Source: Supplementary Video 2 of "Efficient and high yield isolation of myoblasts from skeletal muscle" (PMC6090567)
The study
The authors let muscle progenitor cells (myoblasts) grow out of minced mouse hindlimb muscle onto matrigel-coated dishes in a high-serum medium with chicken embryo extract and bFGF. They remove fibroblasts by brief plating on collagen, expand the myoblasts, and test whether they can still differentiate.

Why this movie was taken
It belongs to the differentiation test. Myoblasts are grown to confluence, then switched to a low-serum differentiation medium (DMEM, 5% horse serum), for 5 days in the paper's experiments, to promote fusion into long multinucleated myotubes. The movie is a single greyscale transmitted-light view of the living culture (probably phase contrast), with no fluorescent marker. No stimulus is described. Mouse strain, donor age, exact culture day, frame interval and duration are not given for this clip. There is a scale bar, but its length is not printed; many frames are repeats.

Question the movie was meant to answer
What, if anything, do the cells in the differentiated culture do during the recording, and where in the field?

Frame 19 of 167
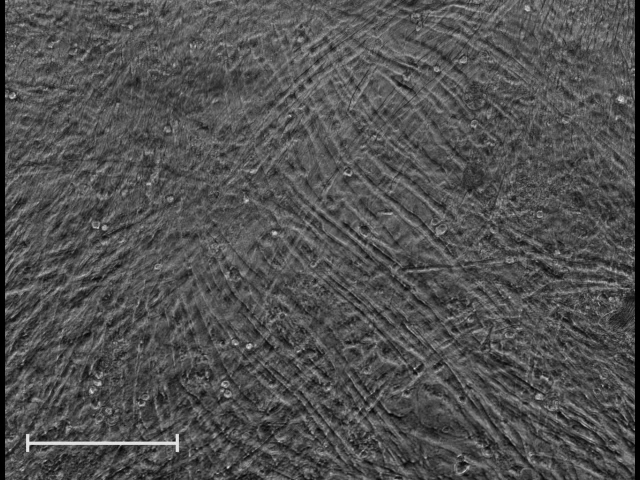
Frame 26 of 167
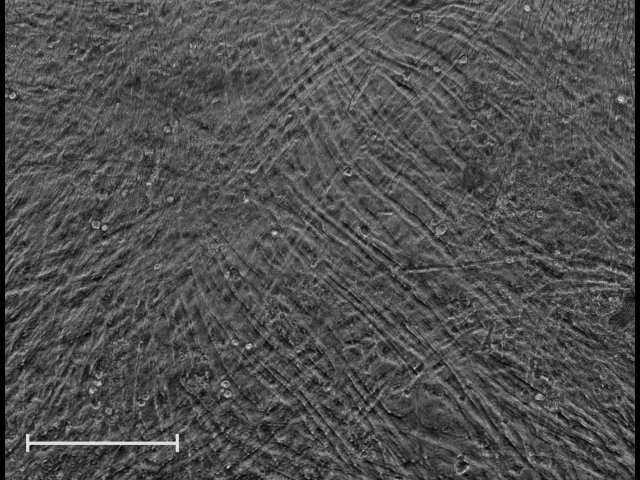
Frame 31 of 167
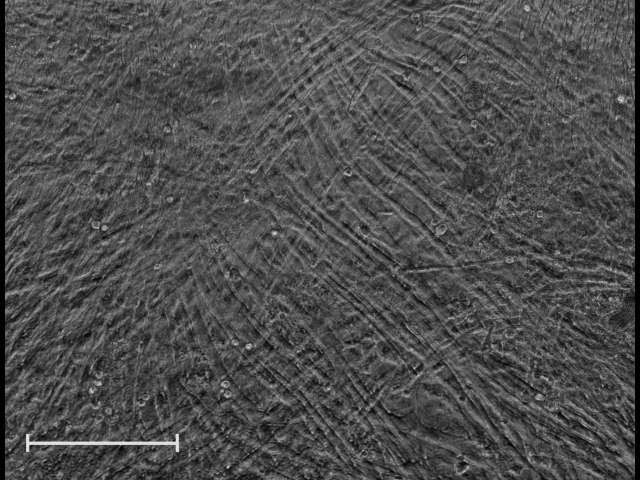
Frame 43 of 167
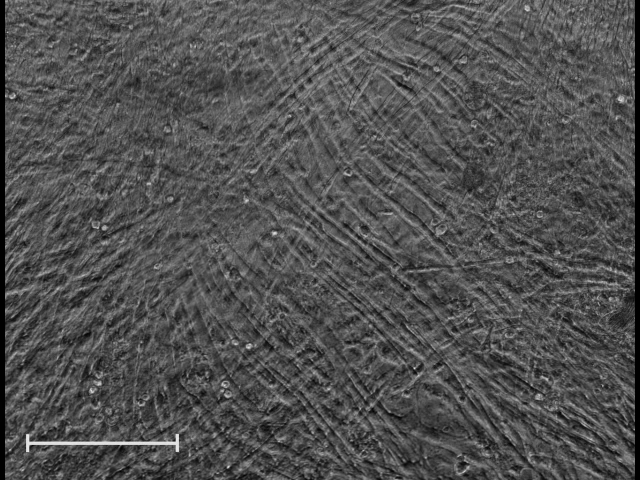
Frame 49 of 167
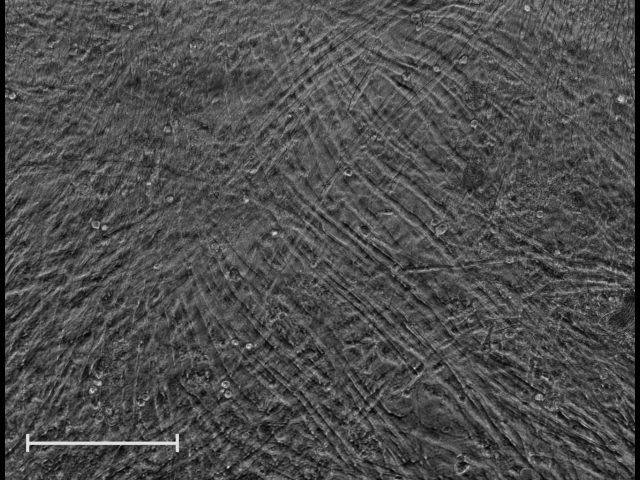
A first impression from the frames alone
The beat may be a nearly regular clock, with the varying patterns produced by sparse sampling; the apparent order could even be reversed. Seen: new images come about every sixth frame, and shortening of the diagonal bundle is caught near frames 13, 37, 55, 73, 91, 103-109, 127 and 151. Inference: these fit a constant spacing of roughly 19-20 frames (a little over three images), with departures of less than one image interval. The left-led pictures recur at every third cycle (31, 85, 145). That is what one stereotyped twitch with a fixed delay would look like if sampled at a slowly shifting phase, so changing recruitment is not required. If the true beat is faster than the image rate, the sequence is a stroboscopic alias. The left group might then lag rather than lead. This alternative weakens the earlier reading that the balance between groups truly varies.

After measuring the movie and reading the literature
One repeated muscle twitch, sampled too coarsely
The cultured muscle fibres appear mostly to repeat one twitch about every three camera images, and much of its changing look can come from catching it at different moments; the film is too coarse to settle how regular the beat is, its true speed, or which side truly leads.

The film shows a sheet of mouse myotubes twitching spontaneously. The first reader suggested that its varying beats are one twitch seen through sparse sampling, on a near-regular clock, perhaps aliased. The decisive test, a faster time-stamped recording, does not exist here, and the paper's other movie gives no replicate.

What is seen: 28 distinct images, one every six frames, with codec refinement between them. All 8 listed beats are present, on average 3.3 images (19.5 frames) apart, none more than 0.6 image from even spacing. Left-led pictures are 3 of 8, at beats 2, 5 and 8.

The stereotyped-twitch reading has moderate support. Active images sort along one sequence, upper left and left centre, then lower right. One waveform with adjustable times predicts held-out images with R2 about 0.85; in fair shuffles 3 of 784 (balance) and 15 of 784 (whole images) did as well. My earlier shuffle, 0 of 120, favoured the real data. In all 4 beats resolved in two images the left is earlier; the other 4 are uninformative. Against it, beat 2 is weak and image 156 fits badly. Changing recruitment is therefore not required for the main pattern, but not excluded.

The clock: a rhythm is present (R2 0.61, shuffled maximum 0.33), though one smoother fit was not significant. Fitted intervals spread by 15%. A strict clock fits worse than 30 of 30 simulations with realistic noise, but 10 of 30 fall as low when frame times jitter by 0.2 image. Biological jitter and uneven capture cannot be separated.

The alias point is formally right: periods of 3.16, 1.46 and 0.76 images fit identically, the middle one reversing the order. With the supplement's 10 frames per second, and no dropped frames, these are about 3, 7 and 13 Hz. Mouse myotubes can spike near 5 Hz and, when old, at 15.8 Hz, so only the return to rest between beats, an inference, favours 3 Hz.

In the passages read, the paper reports only beating; Figs 1-4, all opened, hold no timing data. Nearest is an electrode study of primary mouse myotubes with synchronised, propagating activity whose direction varies. Coordinated spontaneous activity is thus known. What remains is a caution: in this clip, differing snapshots are not by themselves evidence of changing recruitment.

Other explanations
1. Truly changing recruitment or strength between beats (about 20% as the main cause; a contribution is likely). For: weak beat 2; misfit of image 156; whole-image shuffles match the real fit 15 of 784 times; PMC6190753 shows origins and participation varying between spikes. Against: 4 of 4 resolved beats keep the same order; balance shuffles match only 3 of 784 times.
2. Stroboscopic alias of a faster beat (about 10%). Periods 3.16, 1.46 and 0.76 images fit identically (R2 0.609 each); the middle one reverses order, so the left would lag. Pixels cannot exclude it. At 10 images per second these are about 7 and 13 Hz; spiking near 5 Hz, and 15.8 Hz at day 31, is published. Against, by inference only: most cycles return to rest, unlikely for young myotubes at those rates.
3. Uneven capture or dropped frames making a strict clock look jittery: not excluded (10 of 30 simulations with 0.2-image jitter). This concerns the clock and is compatible with the stereotyped twitch.
4. Codec or stage artefact: rejected as the source of the motion. Early images may still be degraded by compression, which could weaken beat 2; untested.

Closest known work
PMC6190753 (opened, passages), nearest: primary mouse myotubes on a 26,400-electrode array. Same: spontaneous nerve-free activity, synchronised and propagating across a culture, mean spike frequency near 5 Hz. Differs: 20 kHz electrical recording, cultures of weeks, 15.8 Hz common rhythm at day 31, direction and participation changing between spikes. Left as new: only the sampling analysis of this clip.
PMC5095645 (opened, passages): rat myotubes with concomitant spontaneous bursts, propagating at 150-200 cm/s. Same: apparently coupled spontaneous activity. Differs: electrical, rat.
PMC10427763 (opened, passages): particle-image velocimetry of primary mouse myotubes. Same: motion analysis. Differs: light-paced, single myotubes.
PMC7720908 (search listing only): temporal aliasing in microscopy of dynamic samples and a remedy. Same: sampling caveat. Differs: instrument method.

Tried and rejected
Second real image at frames 14, 20 ...: rejected as codec refinement. First shuffle test: superseded, biased starts; fair version weaker. First strict-clock simulation (R2 0.89-0.94, CV 3% or less): noise set too low (2.5 against a measured rest scatter of 3.1-4.6), superseded by a check. Periodic scan with one fixed smooth kernel: R2 0.27, below the 95% permutation level 0.29, not significant; with sharper kernels and their own null it is significant, so the result depends on assumed waveform sharpness. Dropping beat 2 does not rescue the strict clock's fit (0.60). A smoothly warped clock fits 0.63, little above the strict 0.61. Direction from fit alone: impossible. Wave speed not computed: scale bar unlabelled.

